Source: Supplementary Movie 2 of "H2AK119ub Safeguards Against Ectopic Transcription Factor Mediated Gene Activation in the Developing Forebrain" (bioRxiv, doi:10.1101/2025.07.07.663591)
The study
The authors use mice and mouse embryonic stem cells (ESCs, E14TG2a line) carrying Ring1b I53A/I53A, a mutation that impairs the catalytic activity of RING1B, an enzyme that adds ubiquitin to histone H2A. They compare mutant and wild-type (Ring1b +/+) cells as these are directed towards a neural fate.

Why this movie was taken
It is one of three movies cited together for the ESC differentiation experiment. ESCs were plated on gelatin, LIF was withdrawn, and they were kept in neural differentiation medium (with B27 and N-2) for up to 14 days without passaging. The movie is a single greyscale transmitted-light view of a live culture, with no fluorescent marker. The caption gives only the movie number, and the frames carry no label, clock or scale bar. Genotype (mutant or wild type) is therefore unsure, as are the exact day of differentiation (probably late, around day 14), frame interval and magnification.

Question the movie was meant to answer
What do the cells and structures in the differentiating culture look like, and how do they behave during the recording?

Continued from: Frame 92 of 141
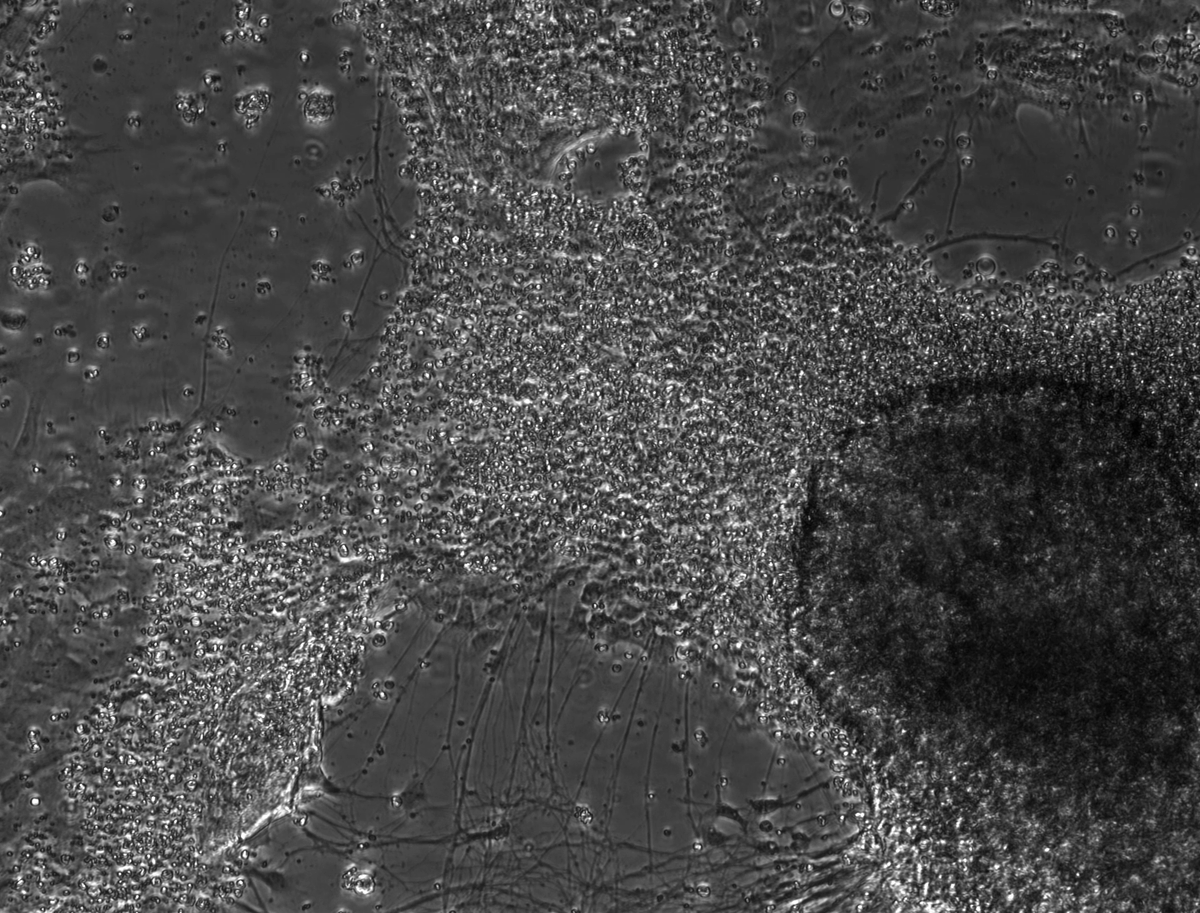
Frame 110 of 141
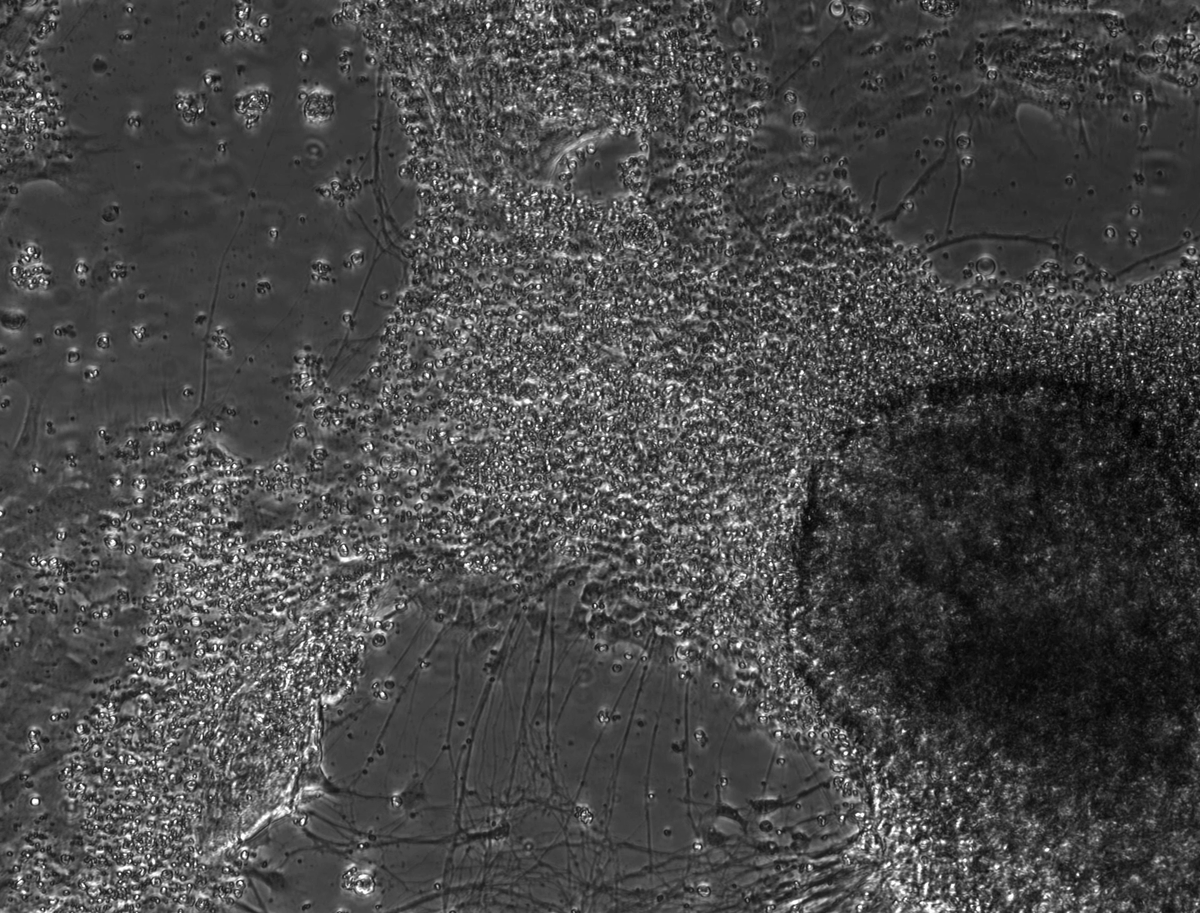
Both contractile patches return fully to rest, as expected between firings of a slow rhythm. The last trace of recoil in the lower arm fades out, its notch regains its starting position, and the cells beside the small opening stay sharp and hold their spacing. The faint grain along the lower arm remains after all movement has stopped, so it is the standing alignment of elongated cells or fibres, and it is stronger there than in the central sheet. Cells lined up along the axis of shortening would suit a muscle-like patch, though alignment alone cannot identify the cell type.

The first patch last fired about 32 frames ago, so this silence is still shorter than the one interval measured and neither supports nor weakens the forecast of a beat near frame 120. If a pacemaker is at work, its membrane is probably drifting back towards threshold, a process transmitted light cannot show. The presumed neurites and thick mass are unchanged.

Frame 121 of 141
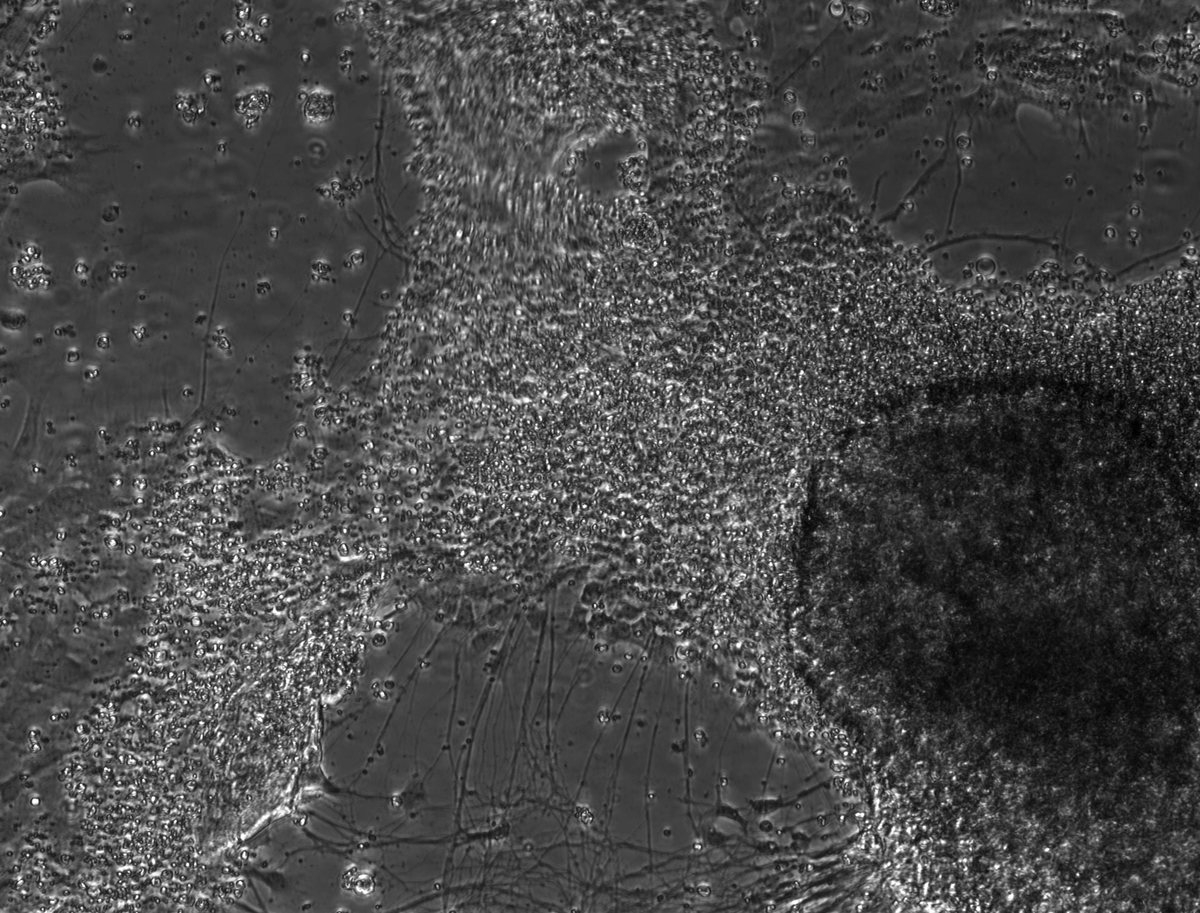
The first patch beats a third time, very close to the forecast near frame 120. This makes a slow, regular rhythm much likelier than the sporadic firing I earlier called equally possible. Its cells stay sharp until the end of the interval, then smear along the arm, blurring the near lip of the small opening and drawing the free margin slightly inward. Onsets now lie about 42 and 42–43 frames apart.

Such even spacing suggests an intrinsic pacemaker: after each beat, membrane currents, calcium cycling or both probably bring a few cells back to threshold, and they recruit their neighbours. That suits immature cardiomyocyte-like cells. Rhythmic smooth muscle, or skeletal-like muscle driven by periodic neuronal bursts, remains possible without markers or blockers.

The streaks fade into the central sheet, and the thick mass and distant neurites stay still, so force remains local. The lower arm is still sharp; a twitch there about four frames after this onset would again favour coupling.

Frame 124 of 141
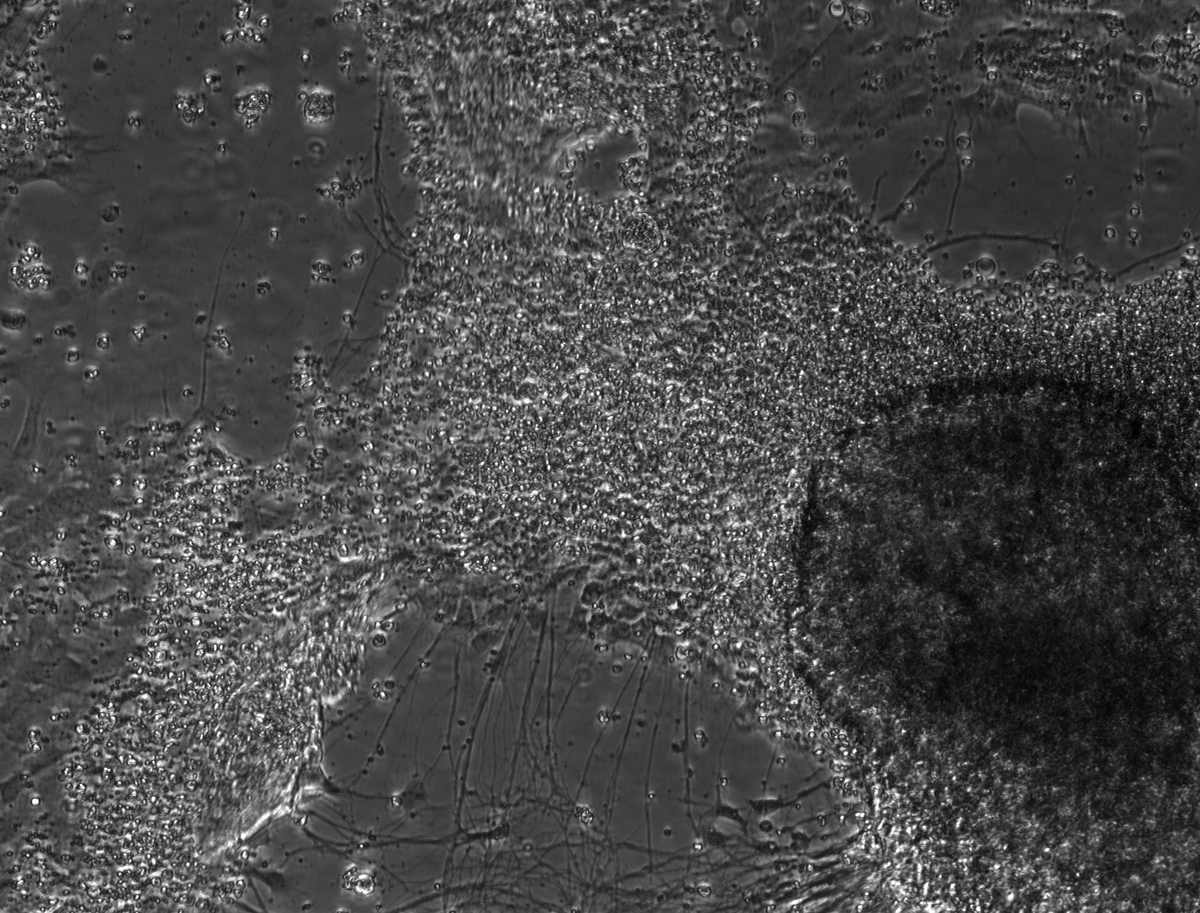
The lower arm follows the first patch for a third time, so the two patches now look phase-locked. Three frames after the first patch fires, the upper cells of the lower arm beside the gap start streaking along the arm, the same delay at which movement appeared before. Independent pacemakers would be expected to drift apart over three cycles, so a conducted signal, or one shared pacemaker outside the field, is now clearly favoured. The tissue between stays sharp, so the signal probably crosses through excitable or gap-junction-linked cells that shorten little, slowly enough to produce the lag.

The first patch meanwhile repeats its own cycle: its cells are mostly sharp one frame after the fast pull, probably at peak shortening, then streak again, less in the last frame. The compact bright cell drifts back down the arm, as expected for relaxation. The opening's lip is still soft, so release is unfinished. The neurites remain straight.

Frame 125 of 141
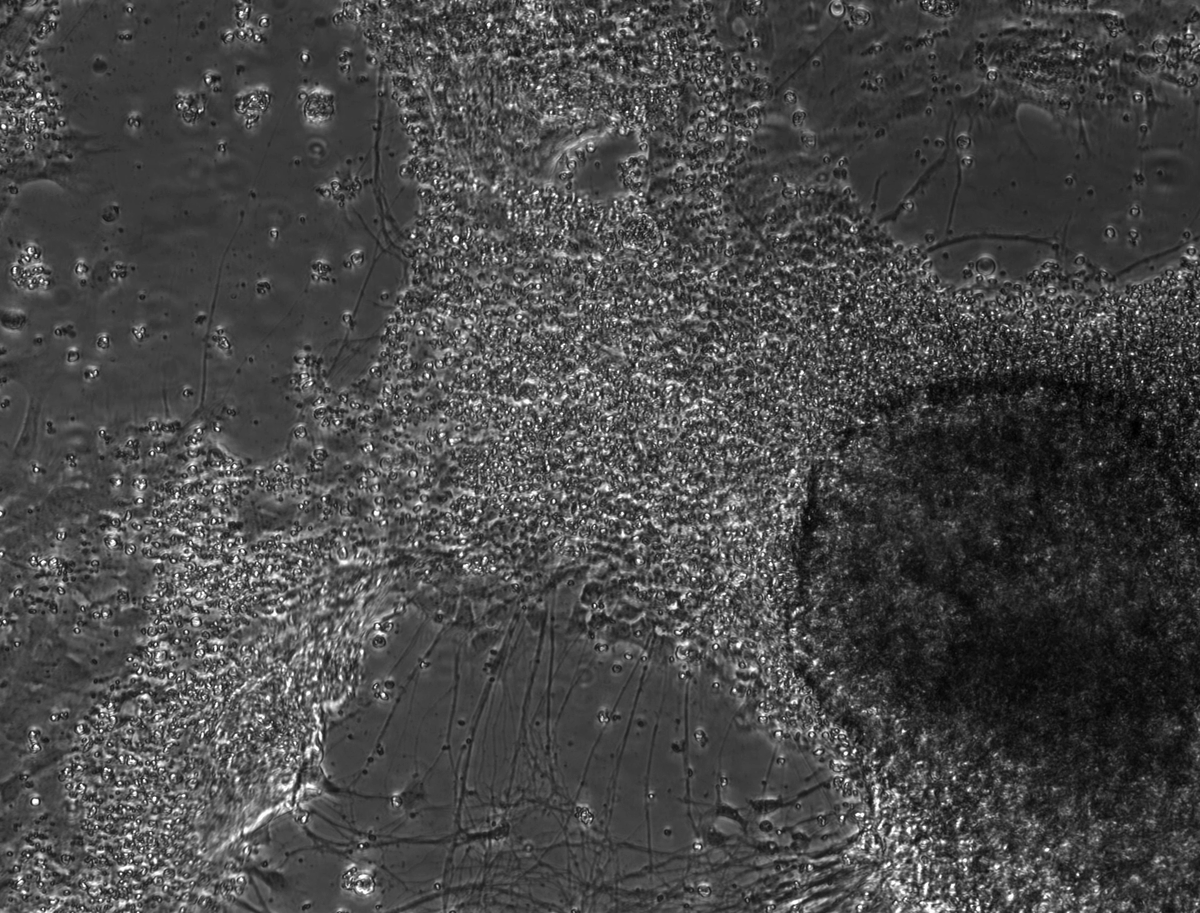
The lower arm is still shortening in its third twitch, and the first patch is close to the end of its relaxation, so the handover between them repeats. In the lower arm, the upper cells beside the gap remain streaked along the arm, and the marginal notch is carried further down it, the direction of earlier pulls. The deeper cells stay blurred too and move up the arm towards the upper ones. Both ends are thus being drawn in together, with the tissue near the notch compacting between them, as expected if the force is made inside the arm.

Beside the small opening, most streaks have cleared and the lip is crisp again, probably as calcium falls and crossbridges detach. The two patches' mechanical cycles overlap, with one releasing as the other shortens. Elastic recoil contributes little to the lower arm's movement, because the first patch tugged it only slightly and it has moved well past its resting position. The presumed neurites stay straight, showing that little force reaches them.

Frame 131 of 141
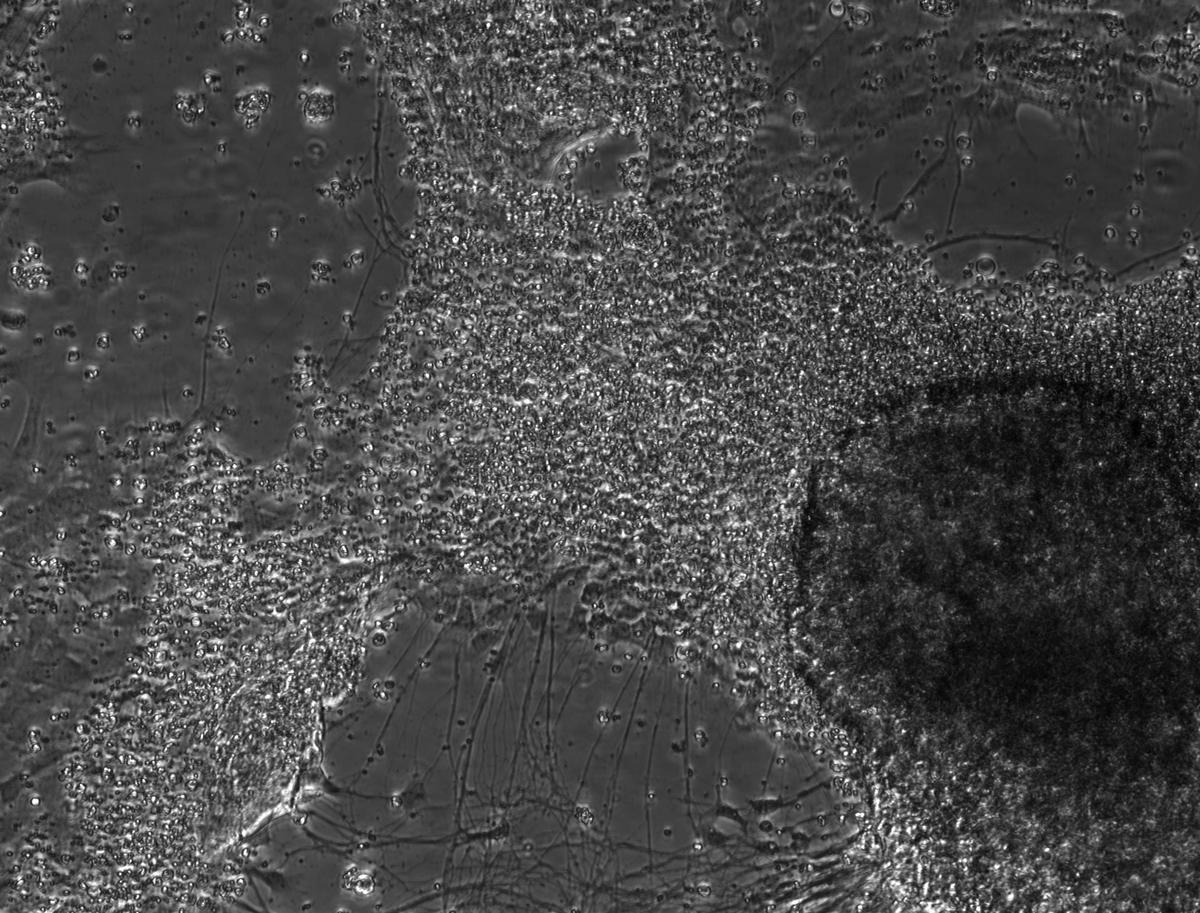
The lower arm peaks in its third twitch and then relaxes, though not yet fully. The upper cells beside the gap change from strong streaks to mostly sharp outlines within one frame, as the fast pull ends at full shortening. The marginal notch stays about one cell diameter down the arm for two frames, then moves back over the next four. By the end it has regained about three quarters of its shift, and the upper cells about two thirds of theirs. Mild smearing during the return shows the cells lengthening more slowly than they shortened, as calcium is cleared, crossbridges detach and stretched neighbours recoil. This brief hold and slow release match the two earlier twitches closely.

The first patch stays sharp and does not re-fire, so each cycle again ends with the lower arm, whose release is several frames longer than the first patch's. This fits one-way recruitment followed by refractoriness, though neither is tested directly. At the observed spacing, the next beat would fall near frame 163, after the recording ends. The presumed neurites show no strain.

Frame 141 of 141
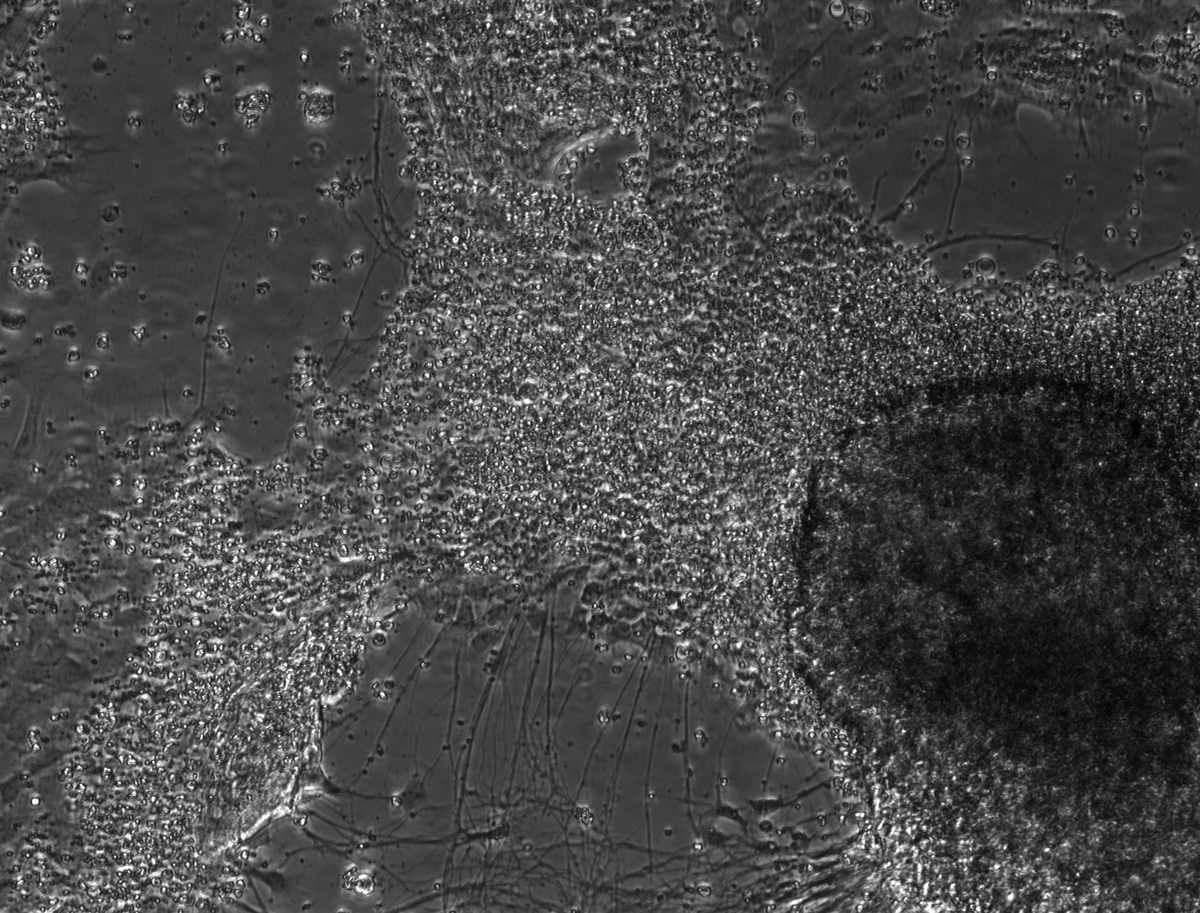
The lower arm finishes its third relaxation, and both patches are at rest when the recording ends. Its upper cells glide the remaining third of the way back up the arm at a falling speed, and the marginal notch regains its place, so this twitch too leaves no lasting retraction. The cells beside the small opening stay sharp. No new beat is expected yet: only about 20 frames have passed since the first patch last fired, half of the usual 42. If a pacemaker is at work, it is probably recovering towards threshold.

Across the movie, three evenly spaced beats, each starting in the first patch and reaching the lower arm about three to four frames later, best fit rhythmic, coupled muscle-like tissue within a neural-directed culture. The arm's settling in the opening frames followed the same course as the end of each later relaxation, so a further beat probably ended just before the recording began. Cardiomyocyte-like identity remains a guess without markers or calcium imaging, and with genotype unknown this field cannot link the beating to weakened RING1B activity. The presumed neurites ended much as they began, so their growth was too slow to see here.

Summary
This late neural-directed ESC culture behaves as a mixed tissue: a dense multilayered sheet, a thick opaque mass, presumed neurites spanning open substrate, and two contractile patches. Around frames 36, 78 and 120–121, cells beside the small opening shorten abruptly, drawing neighbours in by up to about two cell diameters within two frames. They are mostly relaxed about four frames later. About three to four frames after each onset (frames 39–40, 81–82 and 124–125), the lower arm beside the neurite-spanned gap shortens by drawing both its ends towards its middle. It peaks near frames 42, 84 and 127 and relaxes more slowly, over eight frames or more. The sheet then returns to its starting shape, so each pull is reversible. The first frames (1–7) show the same slow recoil in the lower arm, so a further beat probably ended just before recording began.

Onsets about 42 frames apart and a fixed order suggest a slow pacemaker recruiting coupled muscle-like cells, probably through calcium-triggered actomyosin shortening. The mass and neurites stay still, so force remains local. Real time is unknown because the frame interval is not given.

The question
The movie answers the question partly. It clearly shows what the structures look like (frame 1) and that two regions contract repeatedly and recover: the first patch in frames 36–41, 78–83 and 120–126, the lower arm in frames 39–52, 81–92 and 124–141, with little movement in between. It shows no visible neurite growth, migration or division, which may only mean that the recording was short. Both companion movies of the experiment also show repeated local contractions, about every 45 frames in one and every six to nine in the other, so beating is not peculiar to this field. None of this shows which cells contract: cardiomyocyte-like cells are likely but unproven. Nor can it say whether impaired RING1B activity permits an off-lineage fate, because genotype is unlabelled. Loss of another PRC1 subunit, RYBP, does derepress muscle-related genes in neural differentiation of mouse ESCs (PMC10630410), so the idea is plausible.

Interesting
1. The lower arm follows the first patch at a repeatable delay, while tissue between them is only tugged to and fro and shows no clear shortening. Excitable or gap-junction-linked cells may conduct the signal; in a simple cultured network, a bridge of fibroblasts between heart-cell groups slows conduction (PMC3123623). The lower arm moves well past rest, so elastic recoil from the first patch is not the cause, though its slight tug could act as a stretch trigger. I am fairly sure of the order and moderately sure of coupling, since only three full pairs were seen and a shared source outside the field is possible. Calcium imaging, a gap-junction blocker, or cutting the bridge would test this.

2. The evenly spaced beats suggest an intrinsic pacemaker, but neurons could drive skeletal-like muscle: spontaneously contracting myotubes with working nerve contacts arose in human pluripotent cultures meant to be neural (PMC4672046). I am moderately confident of the rhythm and unsure of its source. Longer recording with tetrodotoxin, nicotinic blockers or HCN-channel blockers, plus staining for cardiac troponin T, MYOG and smooth-muscle myosin, would help separate these.

3. Cells in the lower arm are more aligned along the axis of shortening than those of the central sheet, even at rest (frames 110, 141). Repeated pulling may orient them, or alignment may come first; this is a guess. Sarcomere staining and early imaging with and without a myosin inhibitor would distinguish the two.

